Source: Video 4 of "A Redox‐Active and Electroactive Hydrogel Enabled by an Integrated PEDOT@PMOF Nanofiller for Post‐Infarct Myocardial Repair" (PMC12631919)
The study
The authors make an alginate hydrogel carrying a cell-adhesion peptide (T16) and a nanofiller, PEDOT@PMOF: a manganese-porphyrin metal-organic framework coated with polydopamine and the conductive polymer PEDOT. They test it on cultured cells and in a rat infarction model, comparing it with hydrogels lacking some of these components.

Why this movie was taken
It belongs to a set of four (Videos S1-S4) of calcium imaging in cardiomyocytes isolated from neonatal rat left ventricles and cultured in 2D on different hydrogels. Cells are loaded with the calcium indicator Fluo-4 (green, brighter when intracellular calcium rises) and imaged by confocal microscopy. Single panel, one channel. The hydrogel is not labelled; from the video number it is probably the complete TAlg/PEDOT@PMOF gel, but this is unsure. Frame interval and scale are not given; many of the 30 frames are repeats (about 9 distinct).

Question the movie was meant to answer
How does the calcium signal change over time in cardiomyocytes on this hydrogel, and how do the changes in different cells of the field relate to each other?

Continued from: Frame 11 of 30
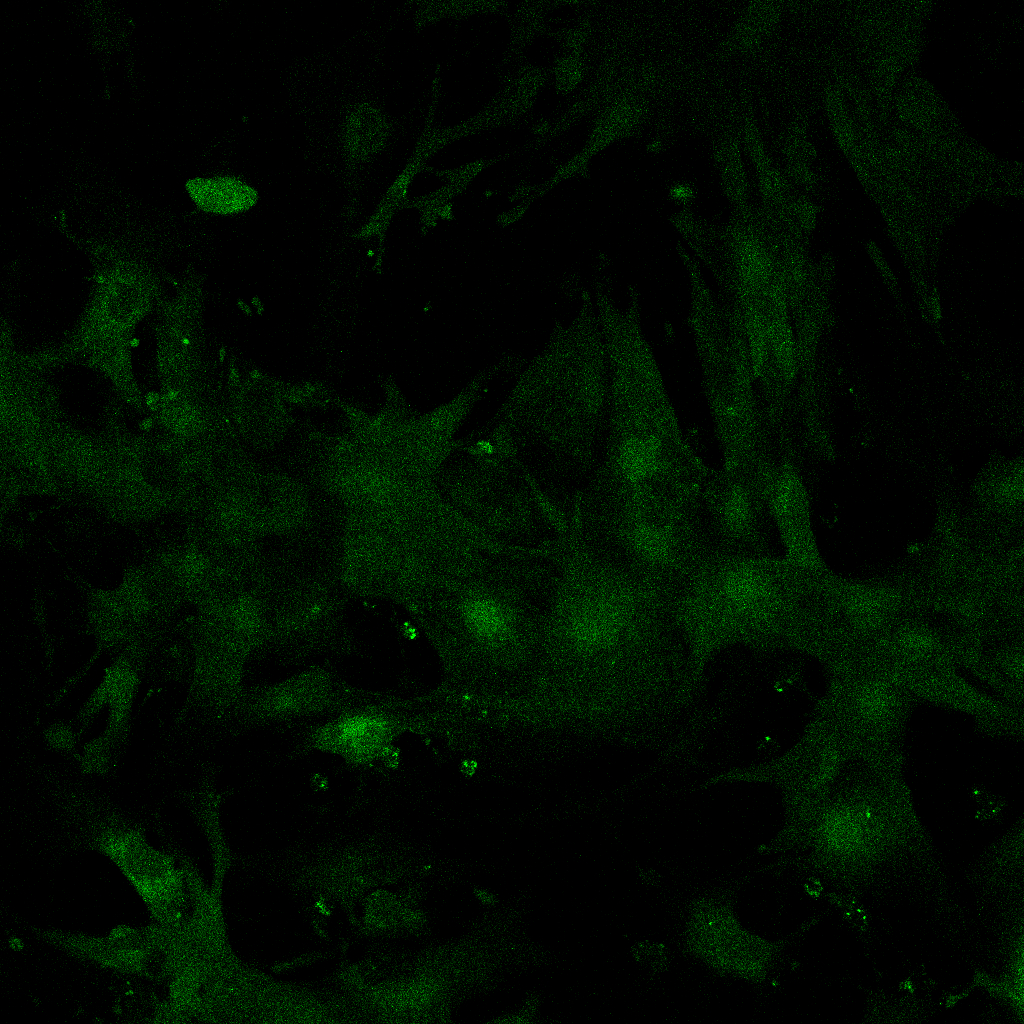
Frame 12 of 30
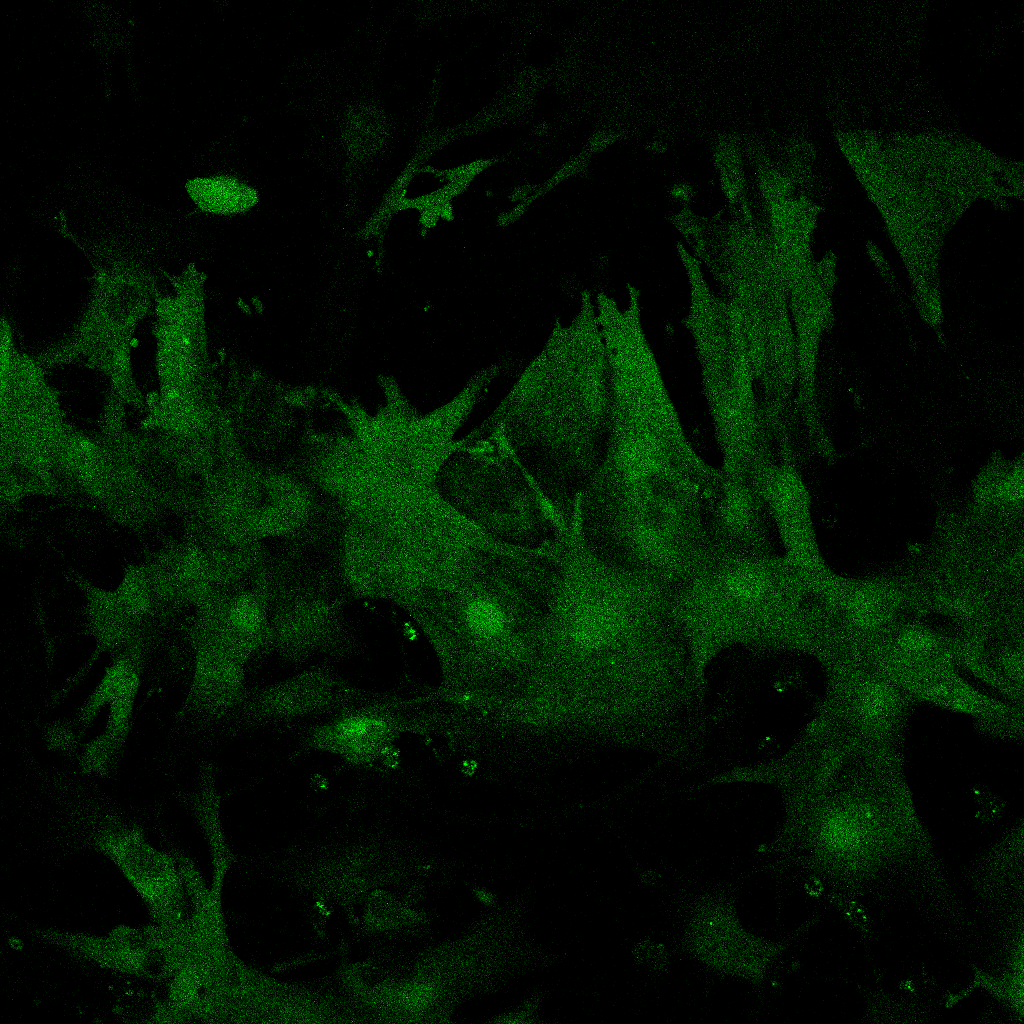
The sheet has relaxed and fired again, only about 1.4 scan durations after the last onset, and this scan catches activation near its start and then follows the decline. With the close beats of frames 5 and 6, this makes a second pair separated by a long rest. The uppermost cells are back near diastolic Fluo-4 levels, then calcium jumps along one level line through the upper-right cells; left-hand and central cells scanned below it are already active. Just after onset, calcium floods the cytosol evenly. Farther down, cytosol dims and rounded centres stand out, fitting a fast, gap-junction-coupled release followed by slower SERCA and sodium-calcium exchange clearance, with nuclei lagging.

The slender branched upper cell brightens about fourfold in one branch, so that branch clearly fires with the sheet. The dim oval area in the centre also follows, to about three times rest, again probably a thin or lightly loaded firing cell and not an inexcitable one. The ring-nucleus cell rises by less than half beside a neighbour that brightens about fourfold, so it may be a fibroblast coupled weakly to the myocytes, or may partly carry out-of-focus light from them.

The isolated oval cell is at its brightest so far when scanned soon after an onset, as expected if it follows each sheet beat.

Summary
The neonatal cardiomyocytes form a connected sheet that beats repeatedly. Presumably each action potential opens L-type channels and triggers ryanodine-receptor release, gap junctions share the depolarization, and SERCA and the sodium-calcium exchanger then clear the calcium. Fluo-4 shows only the calcium result.

No time scale is given, so times are frame numbers, one frame being one scan. All 30 scans differ, so none is a repeat, and the decline after different beats falls on one curve, as consecutive scans should give. Thirteen beats begin, in frames 1, 5, 6, 10, 12, 14, 16, 19, 21, 24, 26, 29 and 30, each along a level boundary separating tissue scanned before and after release. Frames 2, 3, 7 and 11 catch decline; frames 4, 8 and 9 are at or near rest. After the first beat, the rest come in pairs: 1.3 to 1.5 scans apart within a pair, with 2.6 to 4.2 scans between pairs. Rounded centres, probably nuclei, are masked or darker at onset and stand out later.

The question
Largely answered for timing. Calcium rises abruptly, falls by half in about 0.4 to 0.5 scan and returns near rest. Connected cells rise together: in frames 6 and 30, left-hand, central and right-hand cells switch on along one line, agreeing within about ten of 1,024 scan lines with no consistent direction. Most cells follow each beat, including the dim central oval area and a branch of the slender upper cell. The single bright cell at lower left and the small dim cell at lower right stay flat. Beat rate in seconds and conduction speed cannot be measured. The uneven intervals argue against fixed-rate pacing, but gap-junction coupling is inferred. In companion Video S2, two islands with no visible contact fire in the same scans but can differ by about 8 percent of a scan, and the cells in S1 to S3 form smaller or more separate groups. Because the gels are not identified here and the cell layouts differ, no benefit can be assigned to this hydrogel.

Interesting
1. The sheet fires in close pairs, and at the same time after onset the second transient is not measurably smaller than the first. Calcium is nearly back to rest before the second beat, so sarcoplasmic reticulum stores are probably refilled by then. The pairing may come from triggered activity, re-entry or competing pacemaker sites; neonatal rat monolayers often fire from local ectopic sites (PMC4452796). Irregular intervals also occur in Videos S2 and S3. High confidence in the pairing, low in its cause. Test with fast voltage and calcium mapping.

2. The isolated oval cell, without visible contact, tracks the sheet's beats, and its calcium falls about half as fast. In some rests it shows small local bright patches (frames 8, 10, 18), suggesting its own store release. A thin process, the conductive gel or a shared external trigger could link it. High confidence in the match, low in the route. Test with connexin-43 staining, gap-junction block and a non-conductive gel.

3. Probable nuclei switch from darker to brighter than surrounding cytosol (lower-right cell, frames 10 and 12) and are no brighter than it at rest, so thickness alone cannot explain the change. Slower nuclear transients are known in rodent myocytes (PMC4405540, PMC6373492). This could affect calcium-dependent transcription. Moderate to high confidence; dye behaviour may contribute. Test with a nuclear stain, line scans and a nucleus-targeted calcium sensor.

4. The ring-nucleus cell rises by less than half while its neighbour brightens about fourfold. It may be a weakly coupled fibroblast or may collect stray light from firing cells. Low confidence. Test by staining troponin, vimentin and connexin-43 after imaging.

